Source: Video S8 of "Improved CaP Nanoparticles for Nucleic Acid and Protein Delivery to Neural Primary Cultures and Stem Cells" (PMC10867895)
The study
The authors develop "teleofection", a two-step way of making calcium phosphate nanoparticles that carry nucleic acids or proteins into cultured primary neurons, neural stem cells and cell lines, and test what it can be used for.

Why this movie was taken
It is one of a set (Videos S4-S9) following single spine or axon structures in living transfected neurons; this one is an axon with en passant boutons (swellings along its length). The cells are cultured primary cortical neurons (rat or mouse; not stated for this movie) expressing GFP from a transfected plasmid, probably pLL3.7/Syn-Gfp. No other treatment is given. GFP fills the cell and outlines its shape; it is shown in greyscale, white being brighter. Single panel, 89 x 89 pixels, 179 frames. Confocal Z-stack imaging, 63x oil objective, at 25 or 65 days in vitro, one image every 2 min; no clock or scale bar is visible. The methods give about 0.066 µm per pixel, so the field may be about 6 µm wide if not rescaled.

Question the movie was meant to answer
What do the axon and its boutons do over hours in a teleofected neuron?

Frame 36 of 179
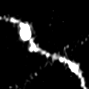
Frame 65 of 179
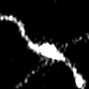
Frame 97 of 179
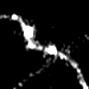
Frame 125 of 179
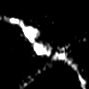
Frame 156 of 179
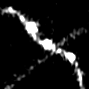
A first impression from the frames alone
Axonal swellings hop about 1 µm between a few recurrent sites, in both directions, with pauses of minutes to hours. Seen: large GFP-filled swellings repeatedly occupy the upper stretch, the bend and the near side of the crossing, with narrow shaft left at vacated sites (upper stretch empty at 65 and 67, swollen at 72, nearly empty at 77, swollen from 82). Positions are judged against the crossing, so stage drift cannot explain them. Known: vesicles are exchanged between boutons, and vesicle packets can recur at the same axonal sites. Inference: the large swellings may be mobile occupants of preferred stopping sites, not fixed boutons. Whole large swellings relocating between pauses is stronger than simple flicker in bouton size.

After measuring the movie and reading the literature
Axon swellings jump between a few recurring spots
On one filmed axon, large swellings repeatedly shrank at one spot while another spot about a micrometre away filled up within the same two minutes, in either direction, and they kept coming back to the same few places.

What cannot be tested comes first: nothing labels cargo, synapses or microtubules, swelling cores are clipped to white, and frames are 2 min apart. The movie therefore shows where swellings are, not what they contain or how they travel.

What is seen, on one axon: I aligned all 179 frames on the thin shaft and the crossing neurite with the swellings masked, and straightened the axon. The field shakes with a 7.2 min rhythm, but afterwards the nearly perpendicular crossing neurite wanders by only 0.74 px s.d.. Swellings shift by 13-22 px, roughly 0.9-1.5 µm. Their positions fall in several clusters, whose exact number is not resolved. The clearest steps are 62 to 63, when the upper and bend region empties and the near side of the crossing fills, and 80 to 81, when the reverse occurs. At 54-57 a swelling goes out and back within 6 min. Rests reach about 1.7 h. The behaviour extends outside the reported window, at 18 to 19 and 177 to 178.

In 15 of 178 steps a large loss at one site coincides with a large gain at another, against 3.5 expected if the sites were independent. That supports relocation or exchange over independent flicker. Three results hold the claim back. Half of the large losses, 15 of 30, have no matching gain. Between non-neighbouring sites, where a straddling swelling cannot mimic a swap, only 5 steps match against 1.8 by chance, p = 0.03, and a lower threshold gives 0.058. Total area changes no less at matched steps than at others.

So the observation stands. The interpretation, mobile occupants of preferred stops, is the leading account at about even odds, alongside in-place size change. Fixed compartments that exchange contents quickly remain a serious rival. Whole-axon sliding explains two paired steps but fails on three others.

None of five other movies shows abrupt hops, but none is another long en passant axon. A red axon does change late in its movie, with its widest point alternating between two places, though never abruptly (0 of 219 steps below r = 0.3, against 11 of 178 here).

The paper only displays the movie as an example of mobility; Fig. S6B has stills and S6E is a placeholder for the videos. The nearest opened work reports GFP-filled boutons that recur at set places, merge and split, and zebrafish axons show travelling pearls. What is left is one finely sampled example of a known kind.

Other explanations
1. Fixed compartments that inflate, deflate and exchange content through the shaft: 0.33. For: 15 of 30 losses unmatched, recurrent positions. Against: full evacuation to shaft width with a matched swap at 62>63 and 80>81. Not separable at 2 min.
2. Axon sliding as a unit: 0.07. For: paired steps at 18>19 (-14/-15) and 135>136 (+14/+15), perhaps 80>81. Against: 54-57 (distal swelling stays at 99-100), 62>63 (+21 against +4), 133>134 (-13 against -2).
3. Drift, focus or projection artefact: 0.05. For: strong jitter, unknown z drift. Against: crossing residual 0.74 px, no repeated frames, shaft stays visible, gains accompany losses more than chance.
4. Display threshold only: 0.05. Clipping is real, but sites fall to narrow shaft, which threshold flicker alone would not pair with gains elsewhere.
Stress-related beading is compatible with 1 or the leading account; no progressive rise in total area (r = -0.14), but cell health was not tested.

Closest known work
Nearest opened: PMC3693093, GAD65-GFP hippocampal slice axons: about 20% of boutons appear, disappear and reappear at specific positions; merging and splitting; short-lived ones 'probably represent snapshots of movement along the axon'. Same: GFP-filled, hours, recurrent sites. Differs: slices, inhibitory axons, 30 min between points, and no obvious translocation of persistent boutons.
PMC12114523 (opened), zebrafish touch axons: minutes-scale travelling pearls, focal inflation and deflation, repeated constriction points. Same: moving dilations and in-place change together. Differs: in vivo, membrane label, no recurrent stops in the passages read.
Abstract only: PMC7578807 (~1 µm bouts of vesicle transport), PMC3103415 (vesicle and active-zone packets recruited to the same site), PMC7105375 (actomyosin skeleton sets axon diameter), PMC11706780 (nanopearling).
Dobie & Craig 2011 (PMC6622636), cited there for bouton mobility, merging and splitting, is probably closer but could not be opened.
Left as new: 2 min sampling of one mature cortical axon showing matched swaps of large swellings between the same few sites.

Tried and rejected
Drift: crossing residual too small. Duplicate frames: none. Axon sliding: 3 counter-example steps. Exactly four sites: not resolved by BIC. Conserved area as evidence of transfer: dropped, because matched steps vary as much as others, 12% against 11%. 'Other axon stayed put': withdrawn, its widest point alternates between two places late in the movie. Pairwise correlations of frame-to-frame change are negative but small beyond neighbours: upper/bend -0.54, bend/near -0.32, upper/near -0.21, and near zero with the far site, -0.02 to -0.07.

